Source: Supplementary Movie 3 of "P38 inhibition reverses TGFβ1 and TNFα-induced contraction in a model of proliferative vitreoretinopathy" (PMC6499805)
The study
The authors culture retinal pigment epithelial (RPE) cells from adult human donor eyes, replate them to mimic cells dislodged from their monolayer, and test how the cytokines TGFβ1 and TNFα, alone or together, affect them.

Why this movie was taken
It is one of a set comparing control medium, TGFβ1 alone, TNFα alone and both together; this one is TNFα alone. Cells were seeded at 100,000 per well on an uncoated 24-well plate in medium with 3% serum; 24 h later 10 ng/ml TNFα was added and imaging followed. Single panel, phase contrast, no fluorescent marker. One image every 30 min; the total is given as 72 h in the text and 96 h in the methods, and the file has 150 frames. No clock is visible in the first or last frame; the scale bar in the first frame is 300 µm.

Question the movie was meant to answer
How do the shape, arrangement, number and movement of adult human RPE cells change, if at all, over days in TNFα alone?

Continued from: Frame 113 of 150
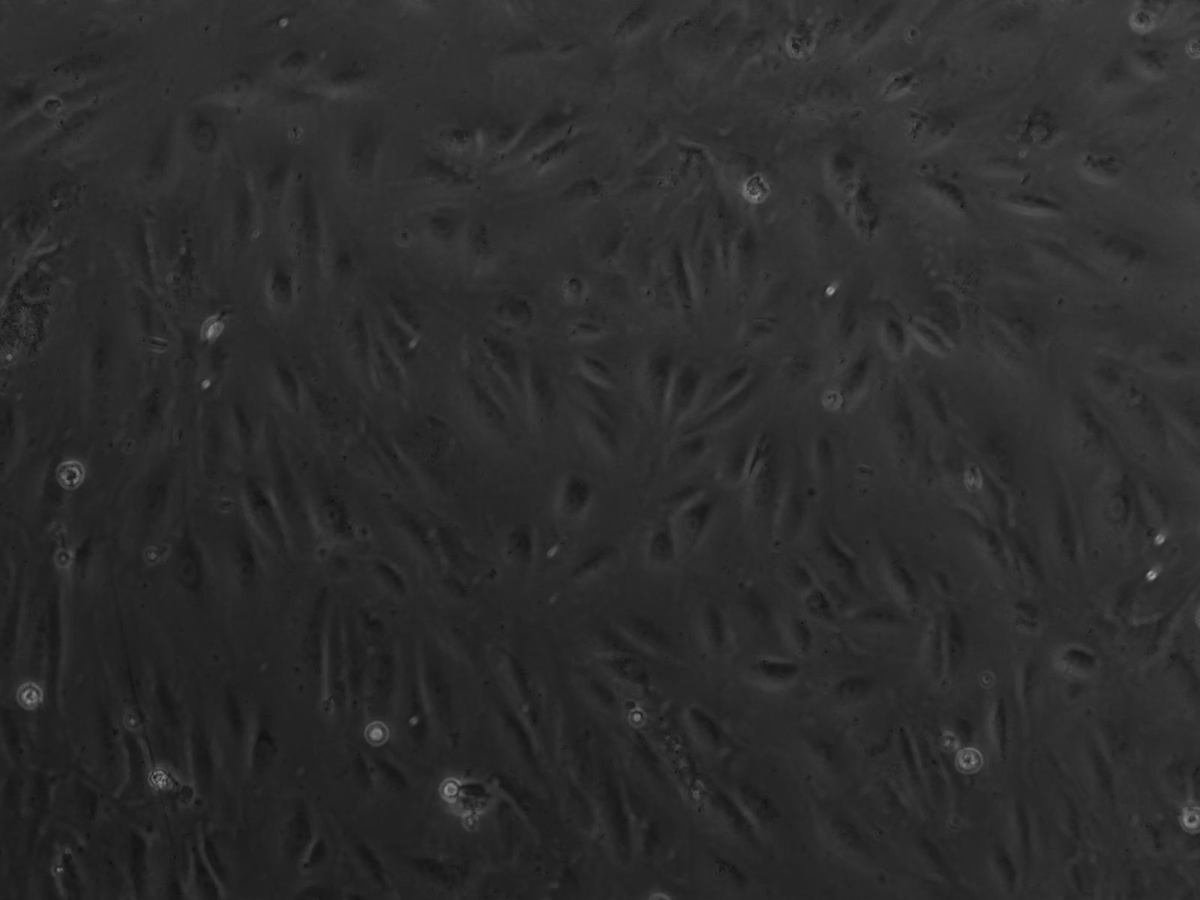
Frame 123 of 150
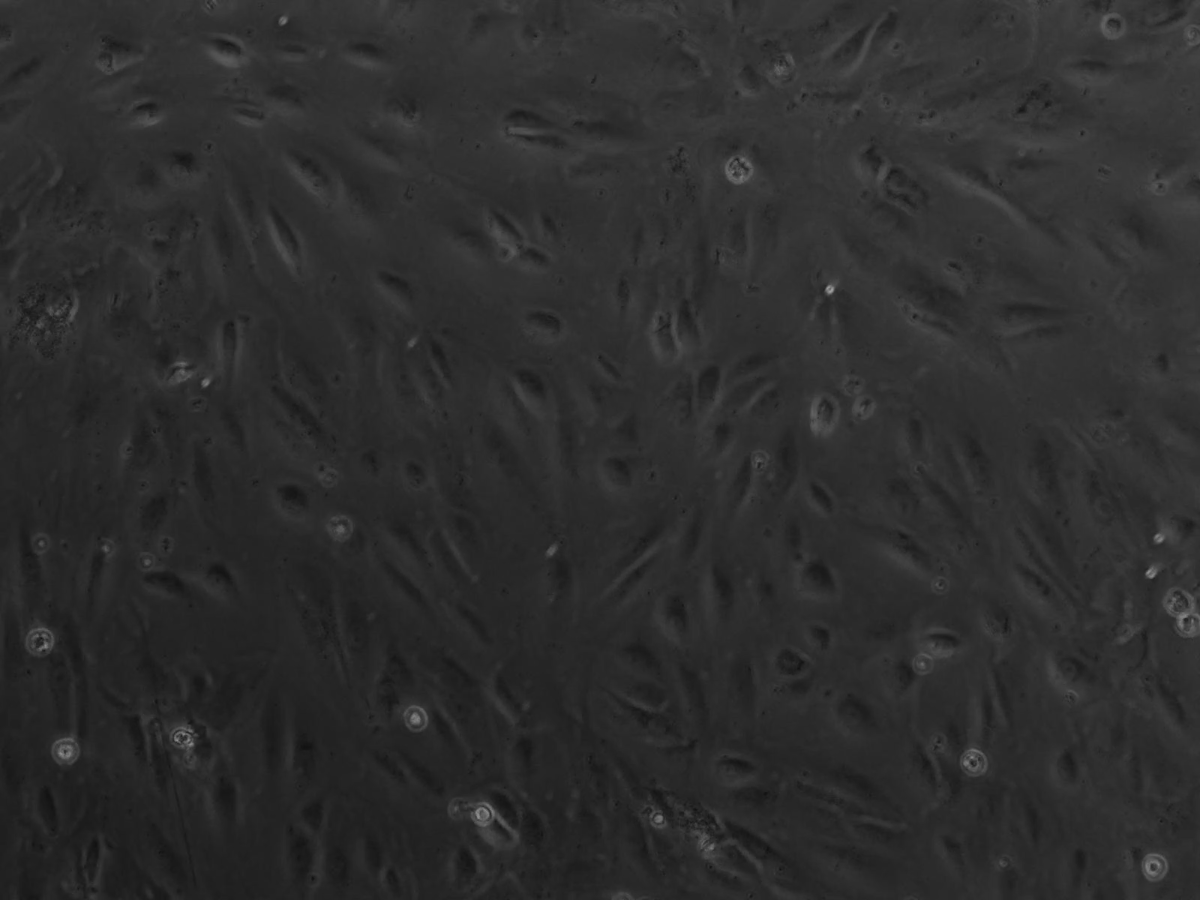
The cells keep streaming and contracting over these 5 h without regaining a sheet, and the clearest pulse occurs in the lower left. A flat cell there draws into a bright-edged fold, stretches into an oval, turns angular again and relaxes by the end, all within about 3.5 h. This looks like repeated actomyosin tension on shifting adhesions; the second oval cell beside it was already there as a spindle, so this is not a division.

Right of centre, an oval cell contracts below a bright body and briefly holds a thin strand up to it. The strand is later gone and the cell is rounder, as if a last anchor let go. With no daughters visible, mitosis is only possible.

The long-lived round cell above and right of centre is still unspread after about 21 h, so normal mitosis is now very unlikely. Unspread round cells at the left move downward while one farther in moves slightly upward, supporting carriage by local streams. The ragged cluster near the lower edge has dispersed into narrow cells. Upper-left cells look more compact, perhaps temporarily. TNFα's role remains unresolved.

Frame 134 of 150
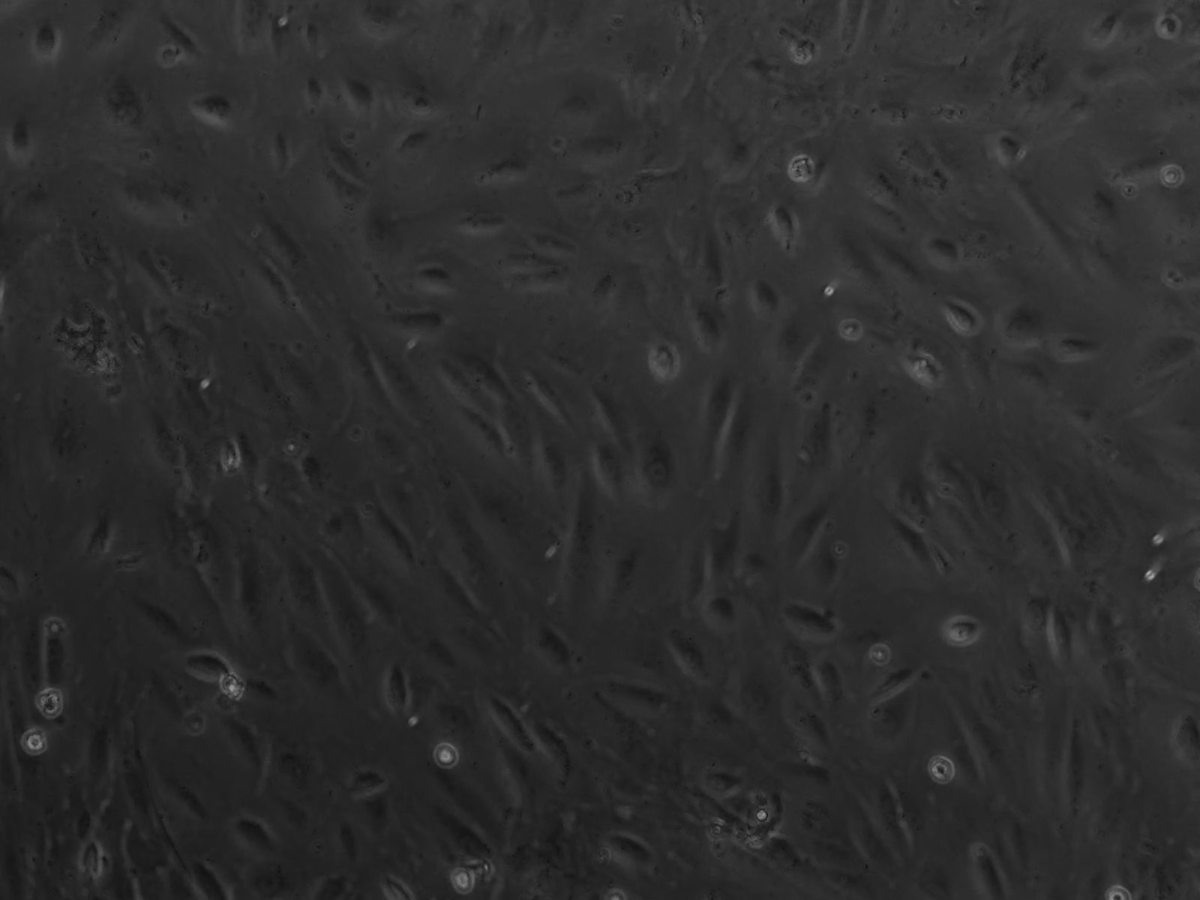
The cells keep streaming over these 5.5 h, and the diagonal spindle files left of centre are longer, still without a sheet. In the lower left, a spindle draws into a bright-edged, two-lobed ring; 30 min later two dark bodies lie in line, joined by a thin bridge that lengthens over the next 1.5 h. Cytokinesis with daughters re-spreading along the file is probable.

Higher in that patch, a cell carrying a small refractile body rounds within about an hour and is a spindle again an hour later, with a thin sliver beside it. The sliver is probably that body, so this looks like one cell contracting and recovering.

The cell right of centre that lost its strand rounds further, then flattens within an hour, compatible with division. A refractile oval farther down stays single for about 5 h, which argues against normal mitosis.

One unspread round cell left of centre dwindles over about 2 h and is gone; lysis, release, spreading or engulfment are all possible. Two others at the left edge converge, so my downward-stream reading no longer covers both. The long-lived round cell above shifts sideways, still unspread after about 27 h.

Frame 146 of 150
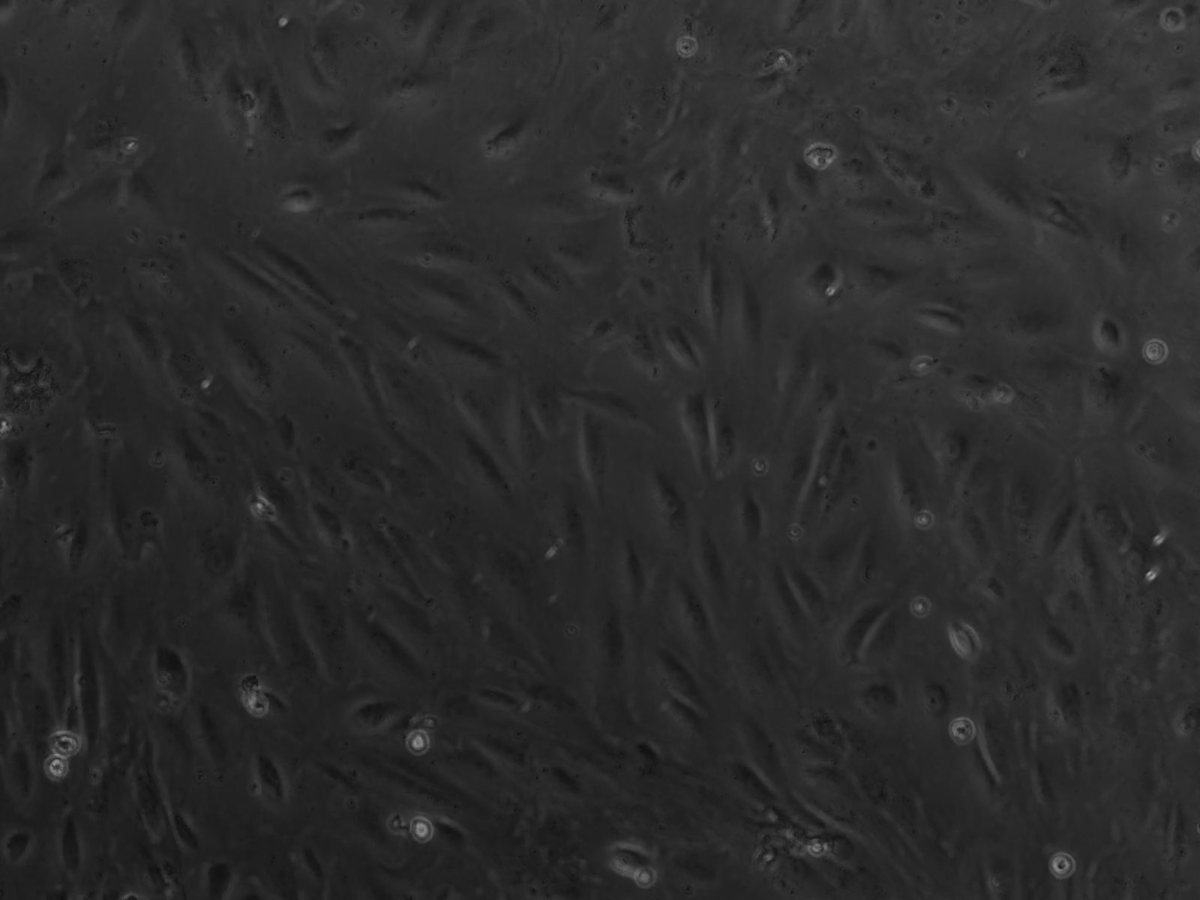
The cells end these 6 h as mobile, aligned spindles rather than an epithelium. Files run diagonally left of centre and steeper near and below it, probably through contact guidance.

In the lower left, an oval cell rounds over about 2 h, becomes fully refractile, then flattens within another hour. Only one dark oval cell lies in its place, so contraction or an aborted division fits better than a completed one. Near the centre, a cell likewise becomes a refractile oval and relaxes as a single cell within an hour. An upper-left cell rounds and disappears among flatter neighbours within an hour.

The two unspread round cells at the left edge touch and then shift around each other beside parallel spindles. They arrived separately, so this is an encounter, not cytokinesis. The refractile oval in the lower right remains single after about 11 h, and the long-lived round cell is unspread after about 33 h, further weakening normal mitosis.

The left-edge granular mass moves outward while fixed specks stay put, so local carriage is likely. TNFα's role remains unresolved.

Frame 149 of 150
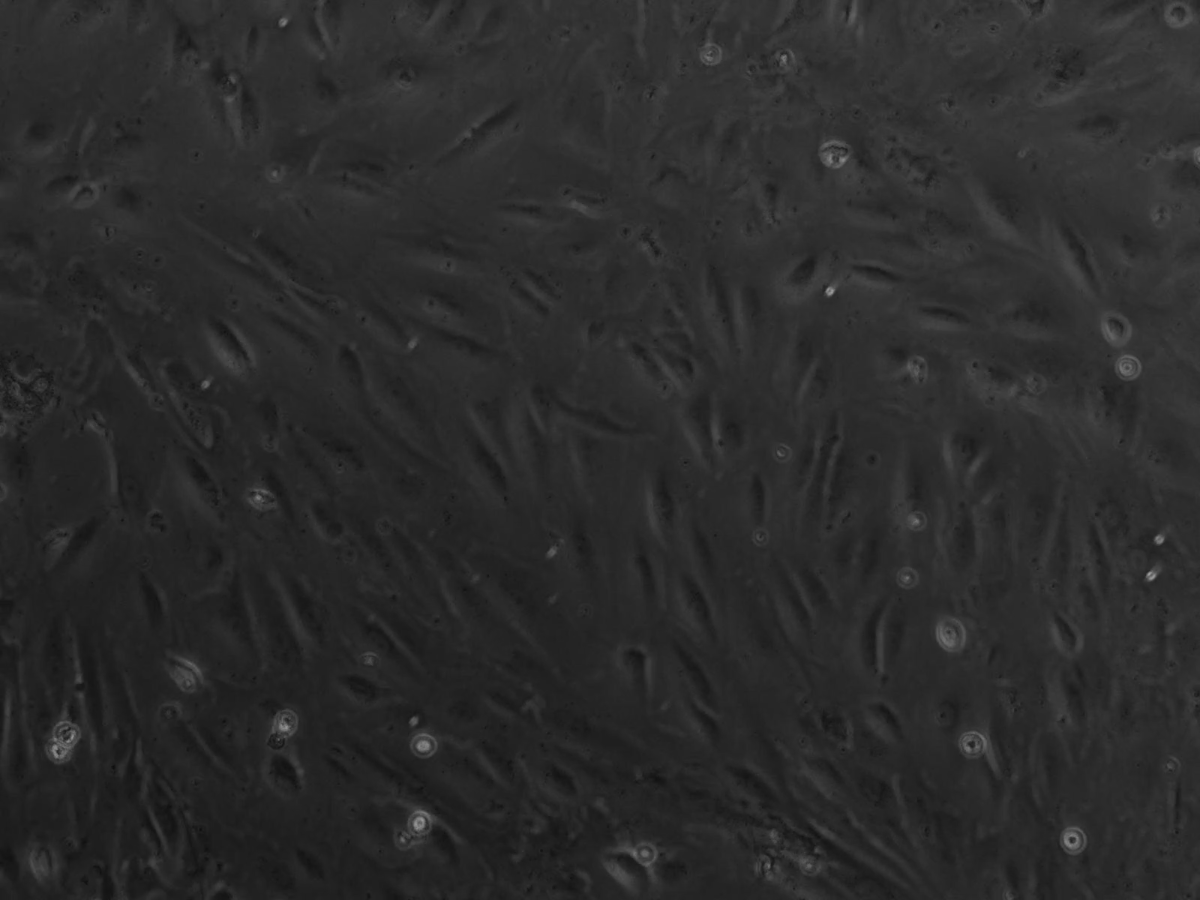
The cells finish as they have behaved for days, as aligned, mobile spindles that contract singly and recover. In the lower left, the cell that rounded and flattened earlier has become a single dark spindle, so no second daughter has emerged. A different dark oval cell, farther toward the left edge, brightens along its edges over about 1.5 h; contraction or early mitotic rounding could explain it. In the upper left, one refractile oval flattens within an hour, and another appears at the edge and is gone 30 min later; brief contraction or unresolved mitosis could explain either. Near the top, a compact cell extends into a long spindle.

At the right, a drifting round cell meets an oval cell that is itself rounding, another encounter that resembles division. The lower-right oval and the long-lived round cell remain single.

After roughly 74 h, spindles occupy much of the early bare space, but no cobblestone sheet or large contracted aggregate has formed. Migration, spreading and division could all contribute.

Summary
RPE cells that have lost their neighbours attach, spread, migrate and divide using actin protrusions, actomyosin tension and changing adhesions; stable junctions would be needed to rebuild an epithelium. At 0 h they were scattered broad, oval and spindle cells separated by bare plastic. By about 5.5 h more lay in short parallel rows. At 16 h the upper-right gap was still open; at 29.5 h cells were sparse there, and by 56 h they occupied much of it. Local alignment rose steadily, and by 74 h long spindles ran in shared directions across most of the field, probably through contact guidance. Throughout, cells rounded or drew up concave edges for 30–60 min. Some of these were divisions: in more than a dozen cases two daughters could be seen, nearly all before 50 h. Others relaxed as one cell, and neighbours sometimes contracted together. Some round cells never spread. No cobblestone sheet or large contracted aggregate formed.

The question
In TNFα, scattered cells (frame 1) become locally aligned (frames 60 and 113) and cover much of the early bare space by frame 149 without cobblestone packing. Cell bodies lengthen only slightly (median length-to-width ratio about 2.0 to 2.4). An orientation score for neighbours (0 random, 1 parallel) rises from about 0.1 to 0.4. Counted cell bodies rise by roughly 15–30% to about 50 h, then level off. Median displacement is about 7 µm per 30 min at first and 11 later.

The control field also fills without a cobblestone sheet and with similar slight lengthening, but its cells stay in a mixed, denser pattern, alignment stays near 0.1 and displacement near 4 µm. TGFβ1 alone resembles TNFα: alignment reaches about 0.3 and displacement about 10 µm. Only the combination gathers cells into large contracted masses with bare gaps. TNFα is therefore associated with alignment and motility, and is not enough here for mass formation. There is one field per condition, and the control cells began clustered and already slower, so cause is not proven.

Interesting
First, the same abrupt retraction can end in two daughters or in one recovered cell. From other work, mitotic and interphase rounding share actomyosin remodelling and retraction fibres (PMC10165398), so shape alone cannot separate them. Brief rounding also occurs in the control, so it is not specific to TNFα. Imaging every 2–5 min with labelled chromatin and myosin, with and without ROCK inhibition, would separate the two.

Second, spindle streams persist although individual neighbours change. I am confident of the alignment, less so of its cause. Cells could guide each other by contact or follow matrix they deposit. Fibronectin staining, and reseeding onto decellularised matrix, would test this.

Third, some round cells stay unspread for many hours, one for about 34 h to the end and another for at least 49 h, and several seem to be carried by moving neighbours. The first grew a large pale bleb, so it is probably dying. Others may be arrested or poorly attached yet viable, and so able to reseed elsewhere. Viability and phospho-histone H3 staining, then replating collected round cells, would distinguish these.

